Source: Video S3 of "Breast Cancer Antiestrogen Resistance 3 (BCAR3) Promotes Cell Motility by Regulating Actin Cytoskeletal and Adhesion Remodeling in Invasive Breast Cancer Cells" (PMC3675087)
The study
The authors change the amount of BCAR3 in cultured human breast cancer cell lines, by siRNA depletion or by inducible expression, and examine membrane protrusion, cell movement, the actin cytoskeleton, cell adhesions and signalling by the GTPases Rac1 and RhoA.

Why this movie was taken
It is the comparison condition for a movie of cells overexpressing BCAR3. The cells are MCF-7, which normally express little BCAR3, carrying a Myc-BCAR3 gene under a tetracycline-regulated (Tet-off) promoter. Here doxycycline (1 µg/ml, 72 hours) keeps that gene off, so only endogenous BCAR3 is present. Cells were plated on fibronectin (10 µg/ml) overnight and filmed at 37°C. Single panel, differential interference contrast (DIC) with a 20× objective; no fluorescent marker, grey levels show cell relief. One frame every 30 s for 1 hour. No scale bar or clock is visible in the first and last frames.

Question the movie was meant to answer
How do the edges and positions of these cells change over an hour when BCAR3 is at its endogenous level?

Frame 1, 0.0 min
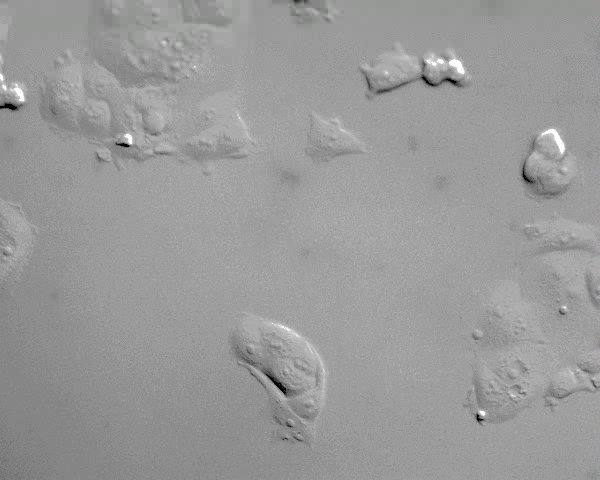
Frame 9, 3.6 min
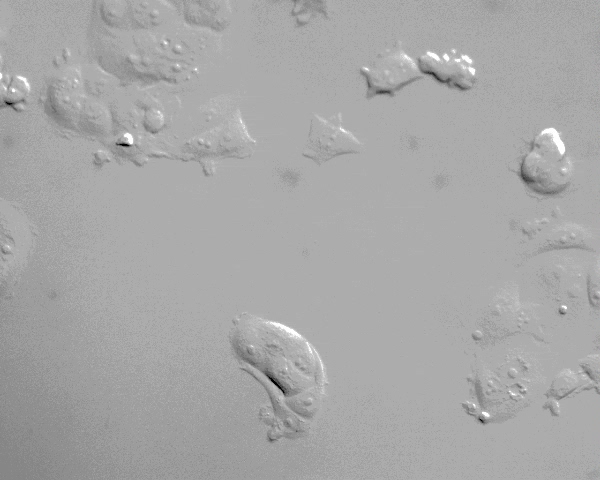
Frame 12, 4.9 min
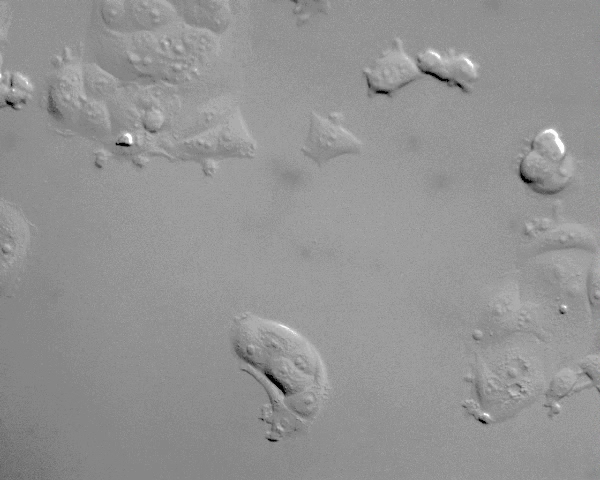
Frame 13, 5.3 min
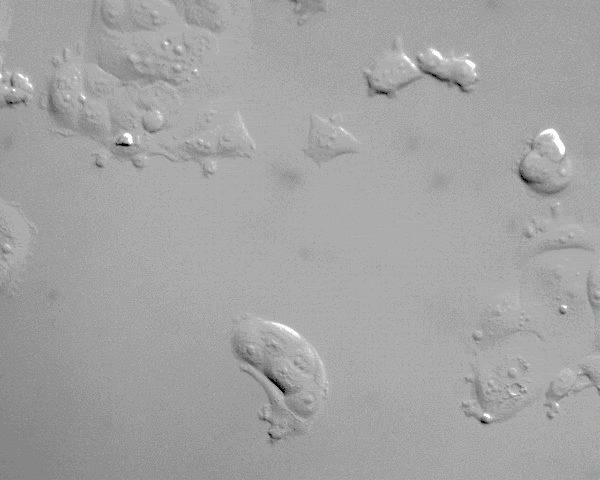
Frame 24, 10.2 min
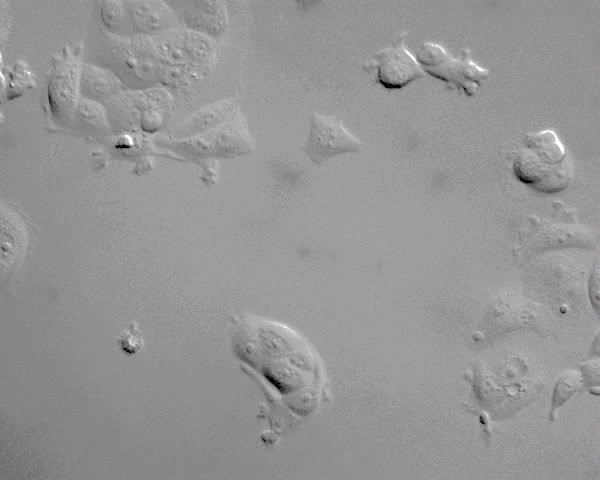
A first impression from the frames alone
The two joined cells exchange states: the spread one rounds up and follows, the rounded blebbing one elongates and leads. Seen: at the start one partner is flat and angular, the other refractile and lobed. By about 10 min the flat one has drawn in a side. By about 36 min it is smooth, thick and nearly without fibres, while the blebbing partner has become long and lower in relief. The pair then shifts toward the partner's free end, with the rounded cell following mainly after 33 min. The notes treat rounding, blebbing and travel separately; the reciprocal swap across one contact is not explained. Inference: the contact may couple the cells mechanically, so that the partner gaining traction unloads or detaches the other, an inducible leader-follower pair at low BCAR3. Entry into mitosis by the rounding cell is an alternative, although no division is seen by 60 min. Sustained elongation and net travel argue against simple death of the blebbing cell.

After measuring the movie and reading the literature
Apparent shape swap is probably a three-cell chain
In one group of breast cancer cells that looks like a pair trading shapes, there are probably three cells: two small rounded ones spread and move off, and the flat one attached behind rounds up about 20 minutes later.

What decides this finding cannot be tested here: there is no nuclear or junction marker, no force measurement and no filmed division. It rests on 1 group in 1 movie, and the only usable joined pair in Video S4 did not behave the same way (0 of 1).

The start and end states the first reader described are real. The refractile body on the right spreads from about 1950 to 3700 px and flattens; the flat cell on the left falls from about 2590 to 1900 px and thickens; the whole group moves right. A neighbouring flat cell shows no comparable change.

A reciprocal swap is not what the time course shows. The left cell shrinks at 0-9 min while its partner grows, but from 9 to 25 min both grow. It then shrinks at 25-36 min, with the partner still growing until about 31 min. Half of the right body's spreading is done by 9.8 min and half of the left cell's fall by 30.7 min. The joint growth survives a 6 px error in the contact line. Rates of area change are not correlated. Some measurements do lean towards coupling: two windows of opposite change, an overall correlation of -0.48, and a stronger one with the leading edge (-0.80). In rates, left-cell shrinkage tends to come 3-5 min before front advance, but with p of 0.20-0.25 this is undecided, and it is the opposite order from the front pulling the rear loose.

The group is probably three cells. The right body has two lobes in frame 1, and a path search that was not told where to look follows one dark boundary from that cleft to the last frame, deeper than all 200 controls. The source paper's Fig. S1A, drawn on this movie's first frame, traces three nuclei here: one in the flat cell and one in each lobe. Against this, I cannot see those nuclei clearly, the boundary is faint at 4-17 min, and dots in the middle segment lie 10-15 px from the traced end point. I put three cells at 80%. 'Elongation' of the blebbing partner is then mostly two cells spreading and separating. That they are sisters just after division is a guess from appearance.

The left cell's late change resembles rear release followed by rounding; no division is seen by 60 min. Its cause is untested.

Respreading after division (PMC7614879), rounding after partial loss of adhesion (PMC10165398) and mechanical leader-follower interaction (PMC6110746) are known. What is left is a single example combining them, of low interest, with no bearing on BCAR3.

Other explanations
1. Continuous reciprocal swap between two cells: against, both areas rise at 9-25 min, L up with R down in only 5% of windows, three tracks; for, opposite change at 0-9 and 25-31 min and overall r = -0.48. 5%.
2. One-way coupling, departing cells pulling L off its substrate: for, L stays attached, rounds late and follows; against, in the lag test L's shrinkage tends to precede front advance (p 0.20-0.25), the opposite order, and S4's partner did not round (0 of 1). Untested by force. 25%, compatible with the best explanation.
3. L's release frees the front to advance (tug-of-war): suggested by that same order, not significant. 20%, compatible too.
4. L enters mitosis: no plate or division, granular interior at 48-60 min, but the film ends. 10-15%.
5. R is a single cell with a large blebbing front: 20%; explains the boundary, not the three tracks.
6. R cells are re-attaching or recovering rather than post-mitotic: cannot be told apart, about half of the three-cell case.
7. Drift, focus or gain: under 3% for the main shape changes.

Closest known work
Nearest: PMC7614879 (passages opened), MCF10A daughters respread within minutes after division, sometimes asymmetrically under Ras. Same kind as R's spreading if R is sisters; there the division is filmed, here it is not. Left as new: only one example in MCF-7 with a third attached cell that rounds later.
PMC10165398 (passages opened): interphase cells round actively after partial loss of adhesion. Same kind as L's rounding; there de-adhesion was imposed.
PMC6110746 (passages opened): followers pull on future leaders in epithelial sheets; measured forces, monolayer, no rounding.
PMC8491951 (passages opened): MDA-MB-231 doublets, often from division, stay together and mostly rotate; no shape exchange.
PMC3675087 (source; passages and figures opened): same group, three nuclear tracks, no shape analysis.

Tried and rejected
Rate cross-correlation at 2.2, 4.0 and 6.2 min windows with phase-randomised nulls: nothing significant, but one movie has little power. Whole-image phase correlation for drift: unreliable, moving objects dominate. First boxes for the single cell and S4 pair missed the cells, corrected; S4 neck finding stayed intermittent. First boundary trace used a hand-read waist and was replaced by an unsupervised path. Post-mitotic motility search found no direct match.

